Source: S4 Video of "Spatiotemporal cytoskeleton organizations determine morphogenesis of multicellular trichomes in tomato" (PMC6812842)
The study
Tomato trichomes (epidermal hairs) are files of several cells. The authors film actin and microtubule markers in living trichomes at different developmental stages, and study mutants and drug-treated plants with altered trichome shape.

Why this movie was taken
It is part of the description of microtubule behaviour during normal trichome development. The plant is a tomato (Micro-Tom) stably expressing EB1a-eGFP from the CaMV 35S promoter, with no mutation or drug treatment mentioned for this movie. EB1a (green) binds the growing plus ends of microtubules, so its signal reports growing ends rather than whole microtubules. The trichome, type II according to the related figure, is at the two-cell stage; that figure concerns its top cell. Single panel, confocal microscopy. The caption gives 10 z-slices at 1 µm steps and 20 time points, but this file has 10 frames; whether each is a projection is not stated. The printed clock runs from 0 to about 3 min 2 s, about 20 s per frame if evenly spaced. Scale bar 5 µm.

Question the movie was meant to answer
How is the EB1a-eGFP signal distributed in the trichome at this stage, and does it move, where and in which directions?

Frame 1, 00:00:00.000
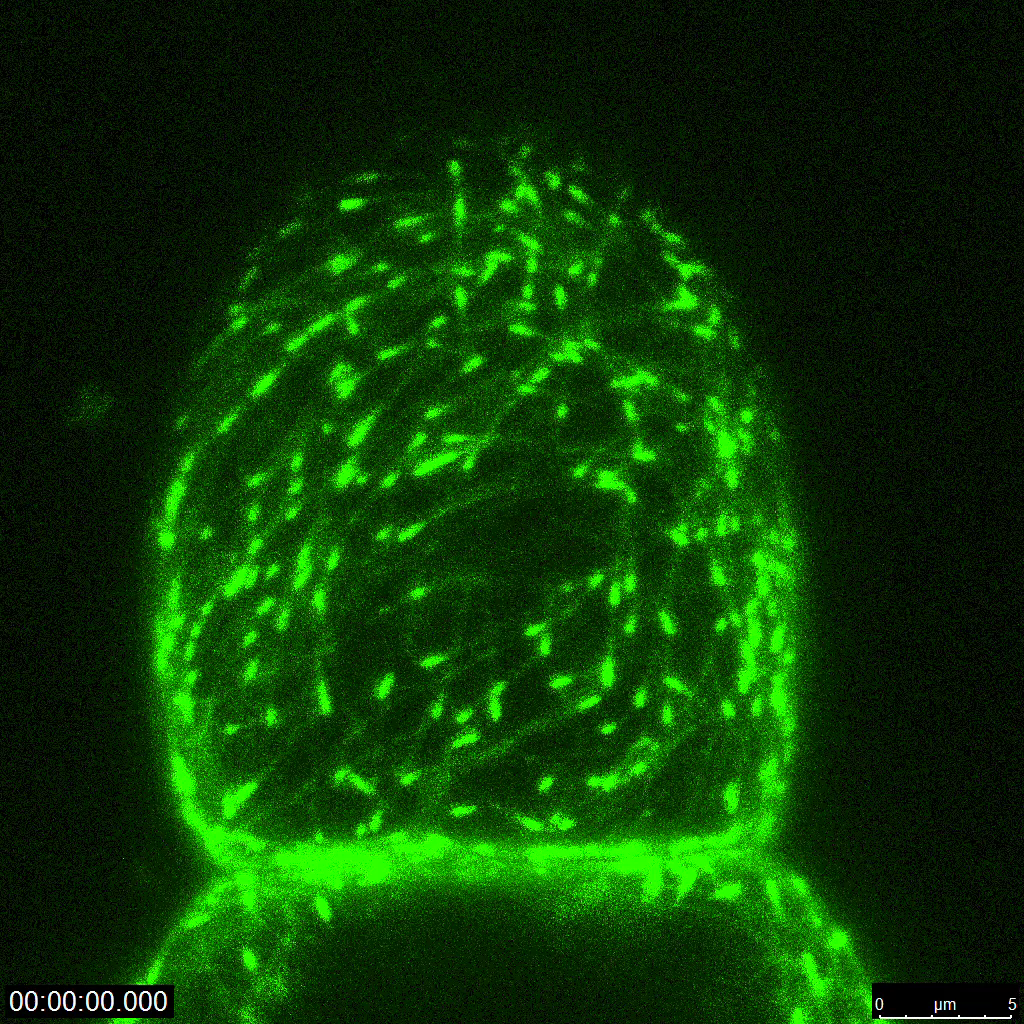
The top cell of this young two-cell trichome has many microtubules growing at once across its cortex, the layer beneath the plasma membrane where plant interphase microtubules lie. EB1a-eGFP marks their plus ends: in other systems, EB1 binds the newly added, GTP-like tubulin cap and leaves as that cap matures, so a short comet means an end that is growing or was until moments ago. Cortical arrays generally guide cellulose deposition and so help set the direction of wall expansion. The movie asks where the ends lie and which way they travel.

Comets are scattered from the dome's apex down the flanks to the cross wall, so growth is not confined to the tip. Many on one flank lie obliquely in shared files, while those near the apex point in mixed directions. Faint lines joining some comets suggest weak EB1a binding along the microtubule lattice, probably helped by 35S-driven expression. The strong band at the cross wall probably combines the cortices of both cells seen edge-on, so it need not mean concentrated growth. The lower cell also carries comets along its sides, around a dark interior that is probably vacuole. One frame shows orientation but cannot establish direction; at typical plant growth rates, comets would move a micrometre or more per 20 s frame.

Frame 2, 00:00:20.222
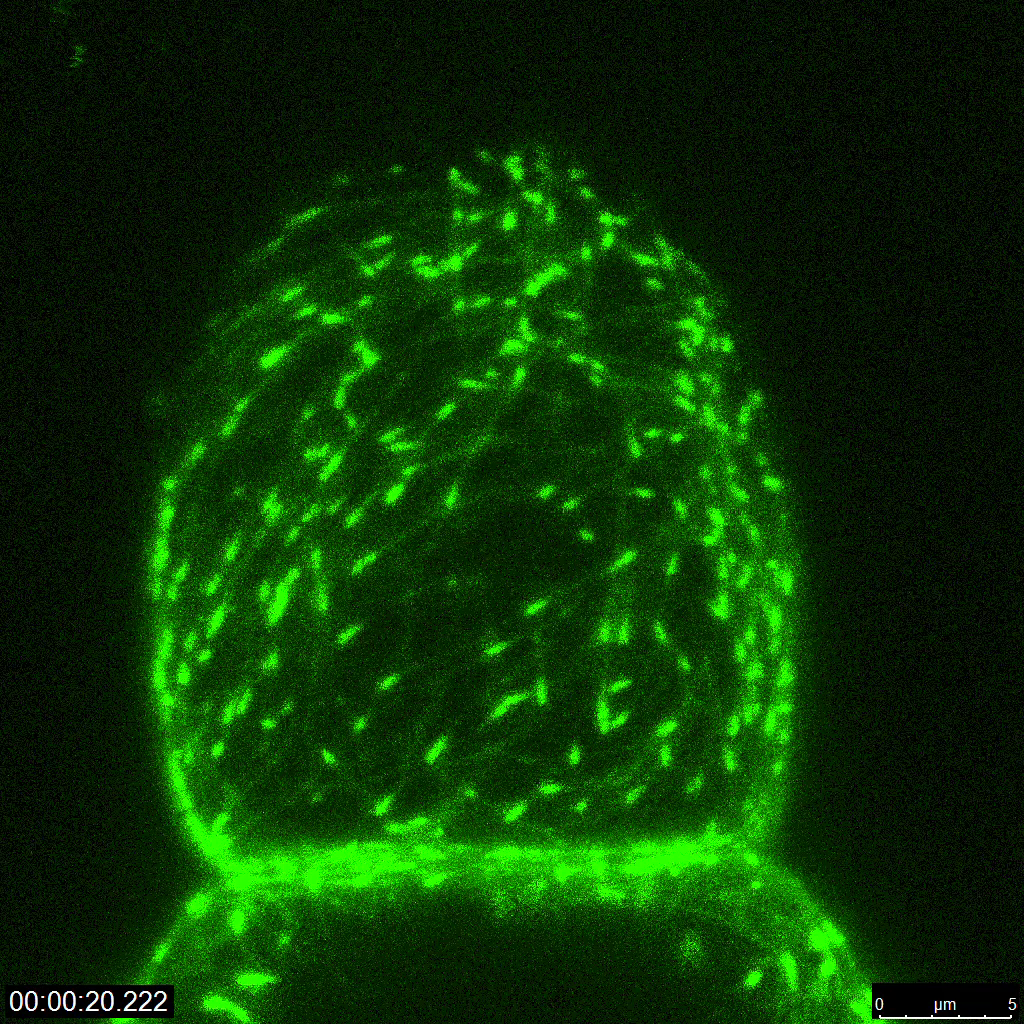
The top cell's cortical microtubules keep growing throughout the cell: within 20 s nearly every EB1a-labelled end has a new position, while the cell outline stays essentially the same. The comets are therefore not fixed deposits, and the change is too scattered to be drift of the whole cell. Some ends have probably advanced, while others stopped growing and lost EB1a as new ones started or were rescued.

The oblique order on one flank survives this turnover, as do some faint tracks, including steep ones across the central face. New growth therefore keeps to the existing array, probably along or parallel to older microtubules. Ends on the opposite flank run more steeply, and the apex remains mixed. The cross-wall band persists, although its bright patches have shifted.

Direction is only hinted at. Nearest comets lie about 0.9 µm apart, less than an end would probably grow in this interval, so few single matches are secure. Across the central face, however, possible successors along a comet's own axis lie baseward more than twice as often as apexward (24 against 9), which favours baseward growth there.

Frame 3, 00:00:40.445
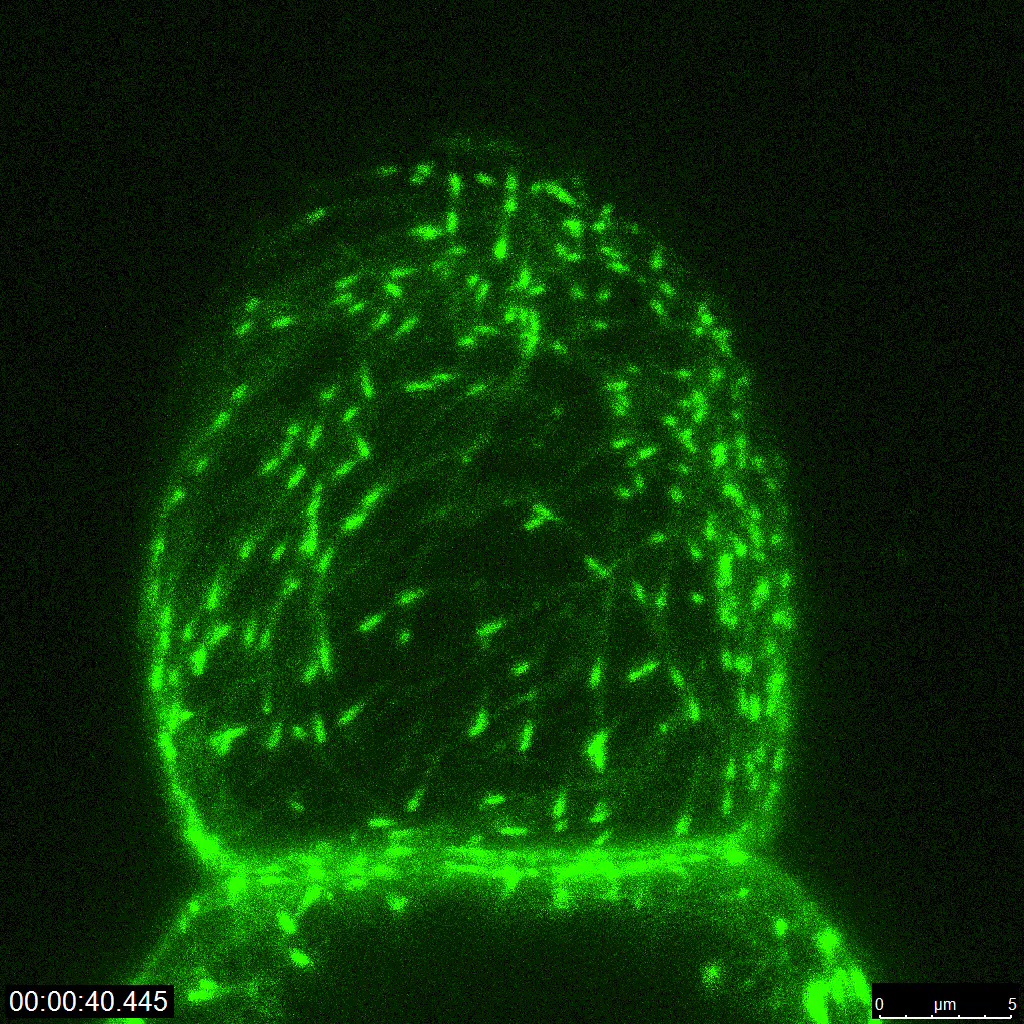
The top cell replaces its growing microtubule ends again within 20 s, and several now appear to follow shared, lengthwise paths. Near the centre of the cell, EB1a comets sit one behind another on two faint, steep tracks, and two similar short files run down from the apex. The simplest reading is that successive ends grow along the same microtubule or bundle. New ends could also start beside older microtubules, but no nucleation event can be identified here.

On the two central tracks, some comets now lie about 1.5–2.5 µm nearer the cross wall than possible predecessors. If these are the same ends, they grew baseward at roughly 5–7 µm/min, plausible for plant microtubules; replacement by other ends remains possible, and this says nothing about the whole array.

Oblique ends between mid-cell and the flank with the oblique files also have likely successors about 1.8 µm baseward along their slants, so the same direction is suggested on paths of different angle. Comets still occupy both flanks, the apex and the cross-wall region, with no clear shift of growth toward one end.

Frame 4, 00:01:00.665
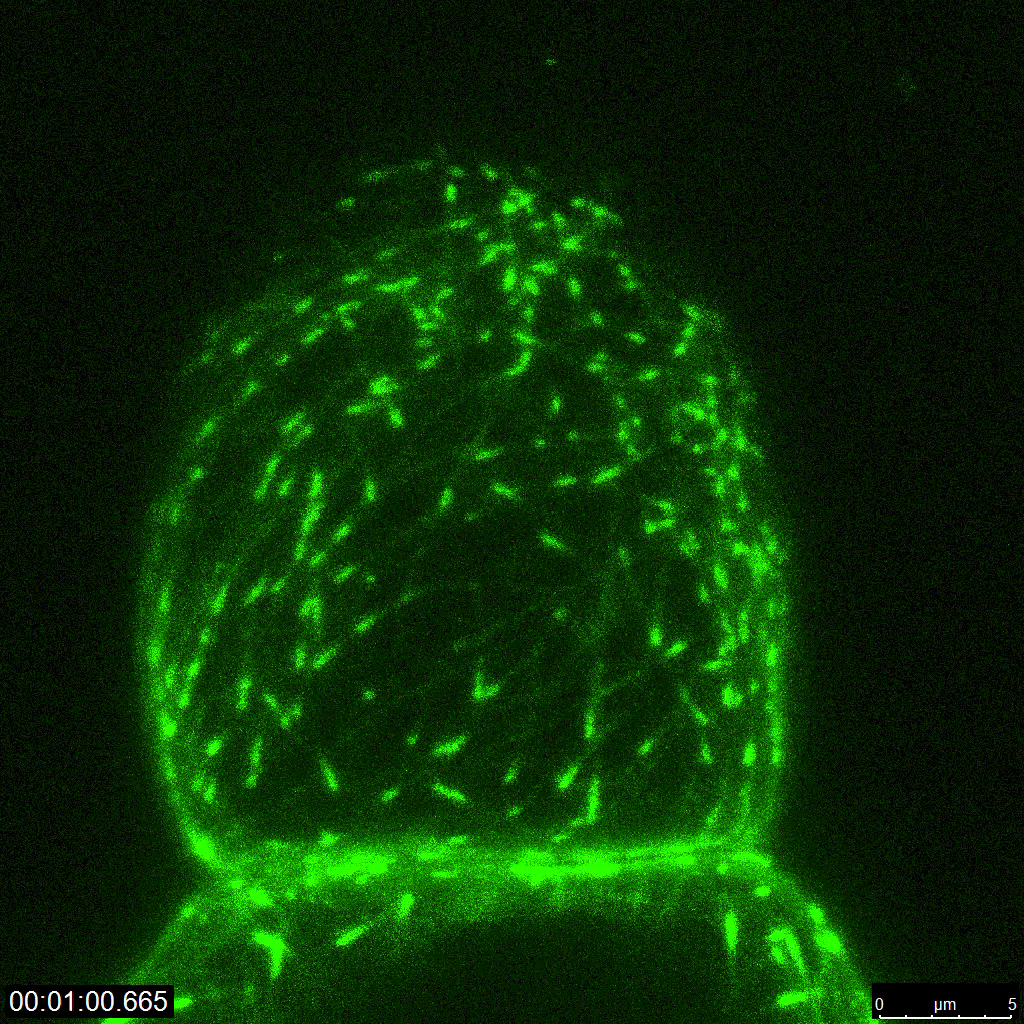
The top cell now gives better evidence for baseward microtubule growth. On the steep central track nearest the crowded flank, two EB1a comets that sat one behind the other both appear about 1.8 µm closer to the cross wall, with their spacing almost unchanged. A matching pair on an oblique track has also moved down its line. Two independent replacements could mimic one such shift, but paired shifts make continued growth more likely, at roughly 5–6 µm/min.

This direction is not universal. In the mid-cell, two comets slanted the other way have plausible successors about 1.5–2 µm nearer the apex, though without a visible track the match is weaker. The array therefore probably has mixed polarity, with ends growing along several paths.

The short lengthwise files beneath the apex have given way to a mixed cluster, so that alignment was transient. The cross-wall signal persists while its bright patches rearrange, consistent with turnover there too.

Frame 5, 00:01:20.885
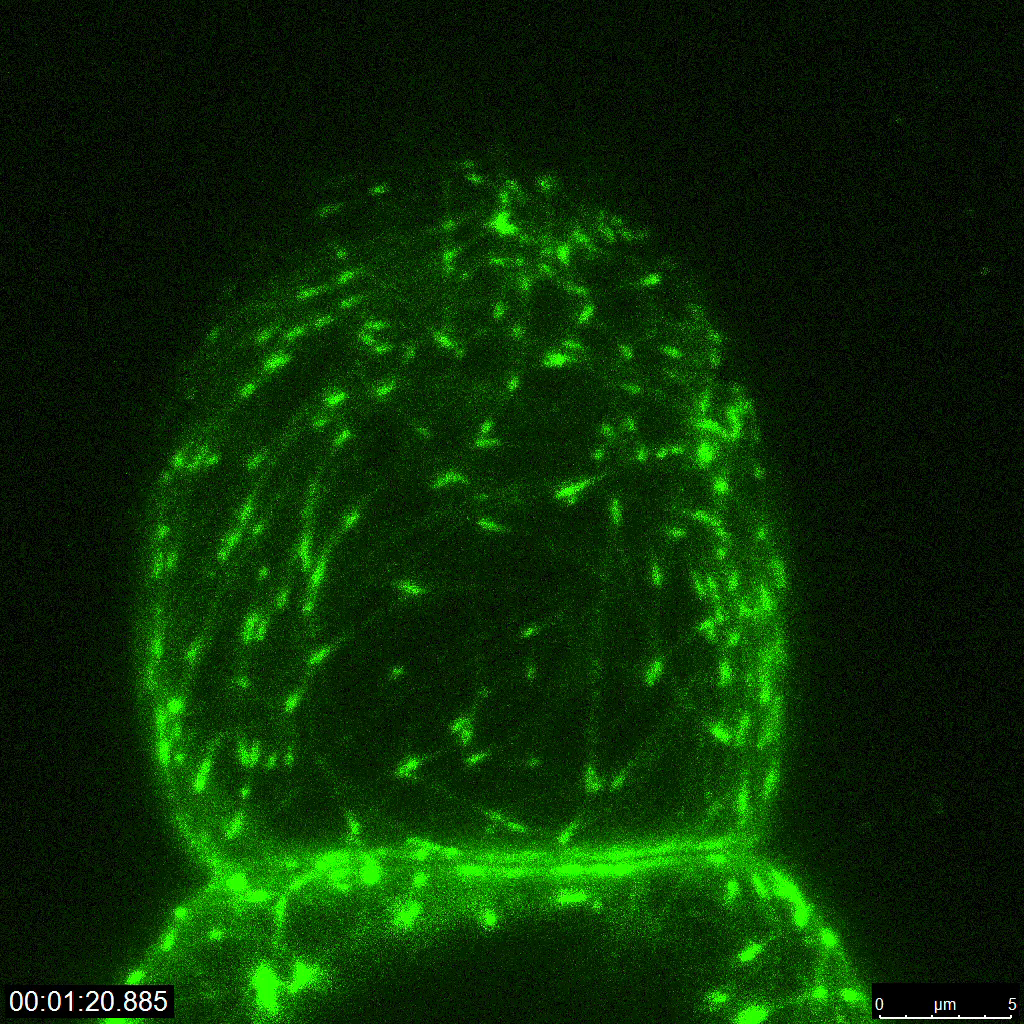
Microtubules in the lower part of the top cell keep growing toward the cross wall. On the steep central track the following EB1a comet has a likely successor about 2 µm farther baseward, while the end ahead of it seems to have grown about 1.7 µm round a bend already visible as a faint line, which supports growth along an existing microtubule or bundle. Nearer the crowded flank, an oblique end has a likely successor about 1.6 µm ahead along its own axis. That gives about 5–6 µm/min, and such varied headings exclude drift of the cell.

Growth in other directions also gains support. The lower of the two mid-cell ends that had headed obliquely toward the apex has a likely successor about 2.4 µm on, now travelling almost straight across the cell toward the flank with the oblique files. Its comet has turned with its path, as expected of one end following a curved track; the match for the upper end is weaker. Baseward growth still dominates the traceable ends here, but the crowded apex and flanks remain hard to follow.

The cross-wall signal still resolves along much of its length into two parallel lines about 0.5 µm apart, consistent with the facing cortices of both cells.

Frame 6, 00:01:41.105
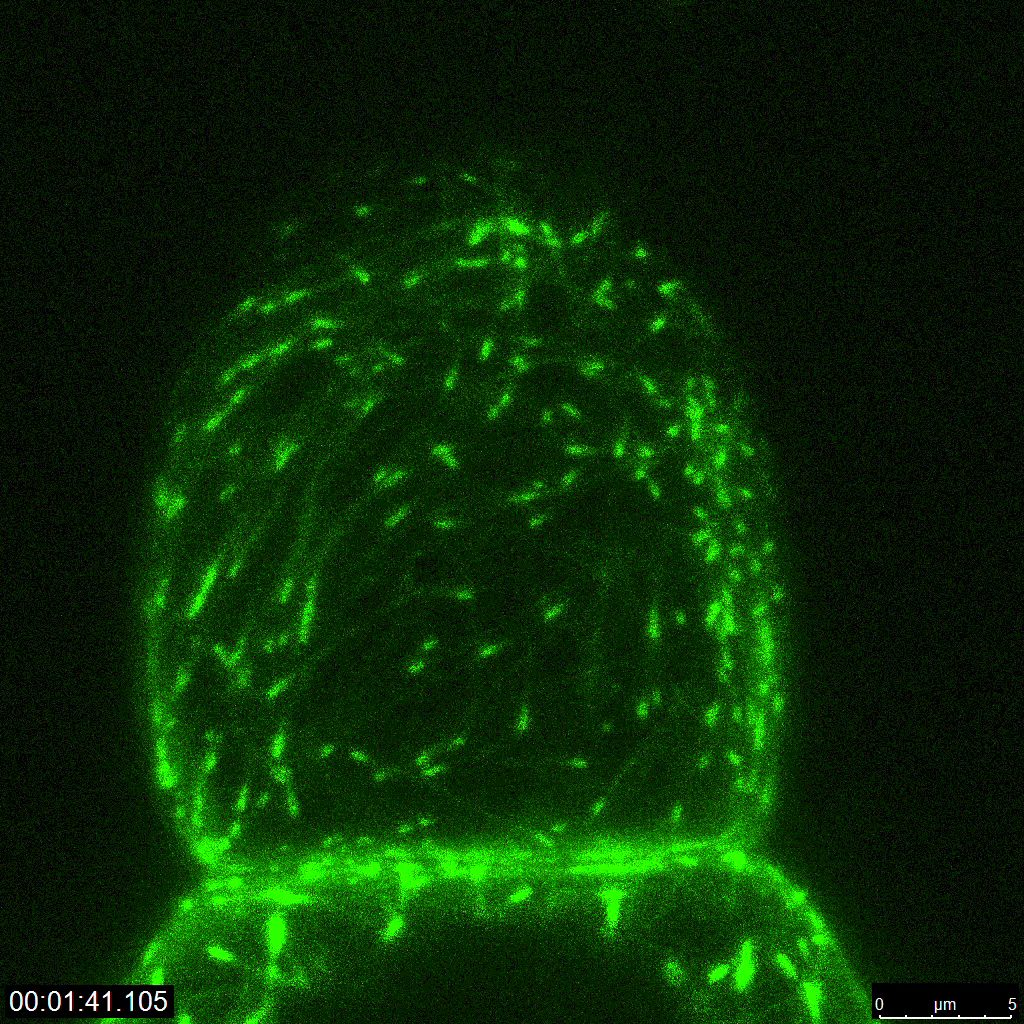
Baseward growth is also traceable on the flank with the oblique files. There, a long EB1a comet and others nearer mid-cell have likely successors about 1.5–2.7 µm farther toward the cross wall along the same slants, so microtubules of similar polarity probably lie side by side. Beside the crowded flank, two comets in line have likely successors about 1.6–2 µm baseward. Likely steps across the cell still give roughly 4–8 µm/min.

Some growth runs across the cell, in both directions. One mid-cell comet, with a faint trail behind it, has a likely successor about 2.1 µm sideways toward the crowded flank, while the end that had turned off its apexward course has probably grown another 1.6 µm the opposite way. A third, dimmer comet has probably risen about 1.7 µm obliquely toward the apex. The array is therefore not purely lengthwise, nor of one polarity. The steep central track has lost its distinct comets and faded, probably because its ends reached the wall region, paused or shrank.

The apex and crowded flank remain hard to trace. Elongated, mainly lengthwise signals now lie just below the cross wall in the lower cell, but their direction is unknown.

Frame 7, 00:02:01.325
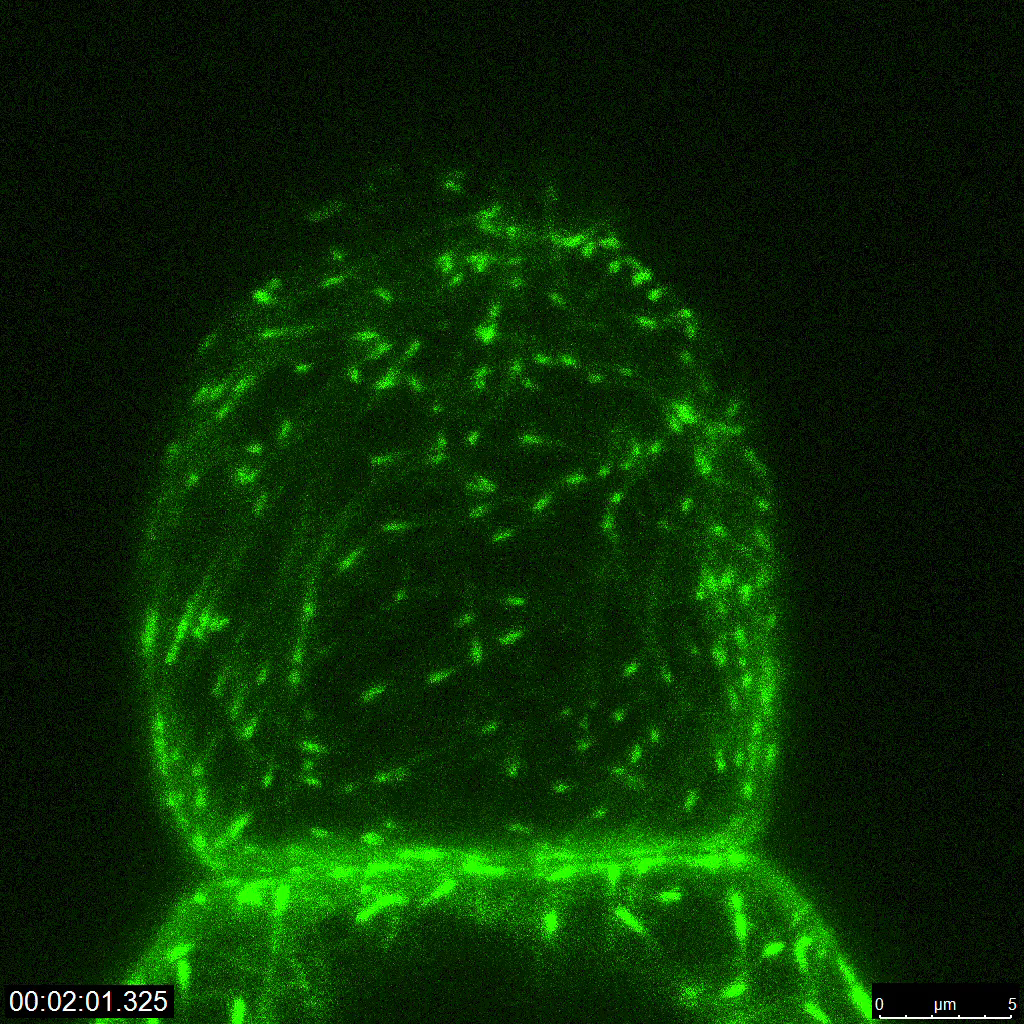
Microtubules across the middle of the top cell are growing side by side in a shared direction, obliquely down toward the flank with the oblique files. At least five EB1a comets there have likely successors about 1.5–2.4 µm ahead along their own slants, or roughly 4–7 µm/min. Such agreement suggests local shared polarity, perhaps from branching or parallel growth along older microtubules, though neither can be seen.

On that flank, the long comet advanced baseward again by about 1.9 µm, and a steep faint track now carries a second comet behind its leading one, consistent with successive ends using one path. Nearer the crowded flank, another end has likely descended its own track by about 2 µm.

Polarity is still mixed. The sideways comet with the faint trail has a likely successor another 2 µm toward the crowded flank, against its neighbours, and the dimmer comet has probably risen another 1.7 µm obliquely toward the apex, antiparallel to the ends beside it. The apex remains hard to trace. In the lower cell, signals beneath the cross wall now include more oblique ones, so the mainly lengthwise arrangement did not last.

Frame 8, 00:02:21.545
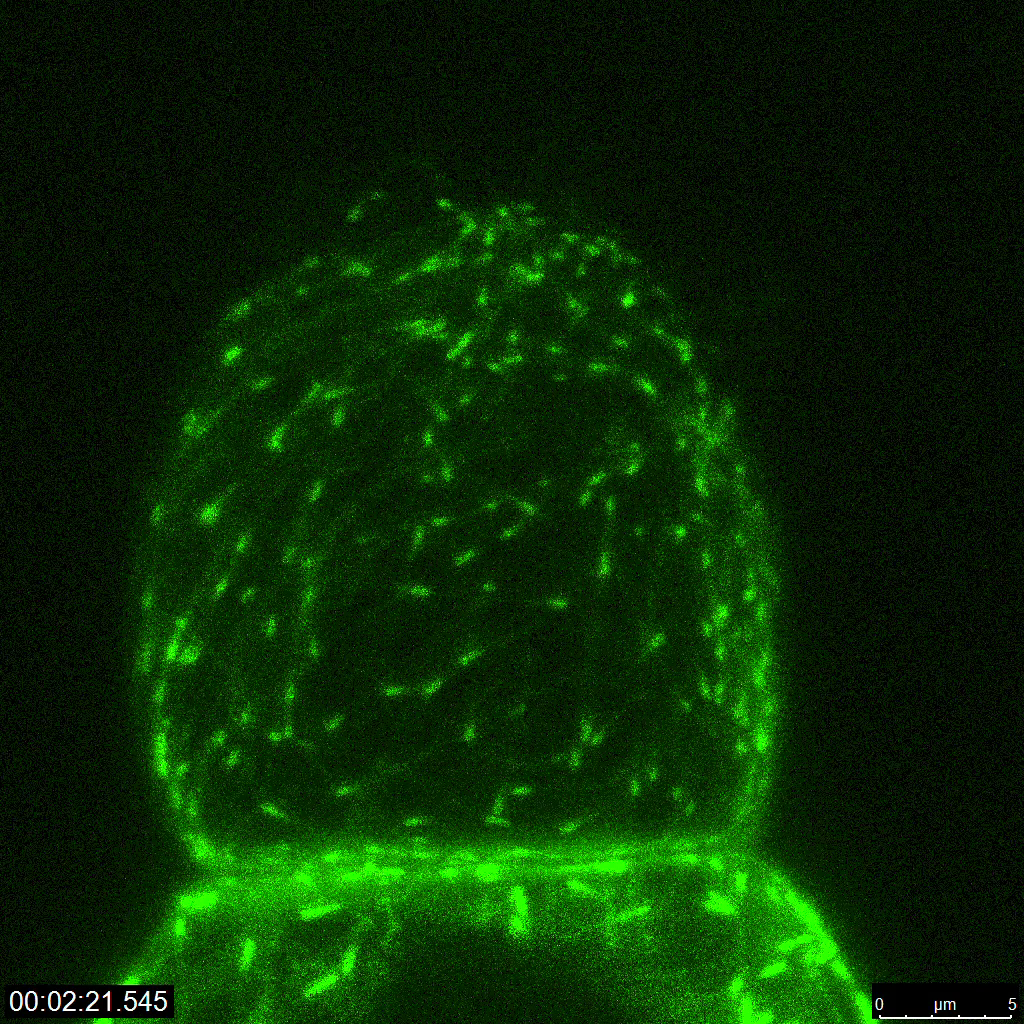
Microtubules across the middle of the top cell continue growing obliquely baseward, so their shared direction has now lasted for at least two intervals. At least five EB1a comets there have likely successors 1.6–1.9 µm along their own slants, roughly 5–6 µm/min. Higher on the oblique-file flank, two more probably descended about 2 µm, suggesting that this polarity reaches toward the dome's shoulder.

On that flank's steep faint track, the leading comet probably advanced about another 1.5 µm, and several comets now share the path. This fits ends growing repeatedly along one bundle, though their origins cannot be seen. Toward the crowded flank, another end probably grew about 1.5 µm down a line that now joins it to a second comet behind.

The sideways comet likely moved a further 1.7 µm against its neighbours, so the mixed polarity persists. The apex remains crowded and hard to trace; bright patches at the cross wall and comets in the lower cell have again turned over.

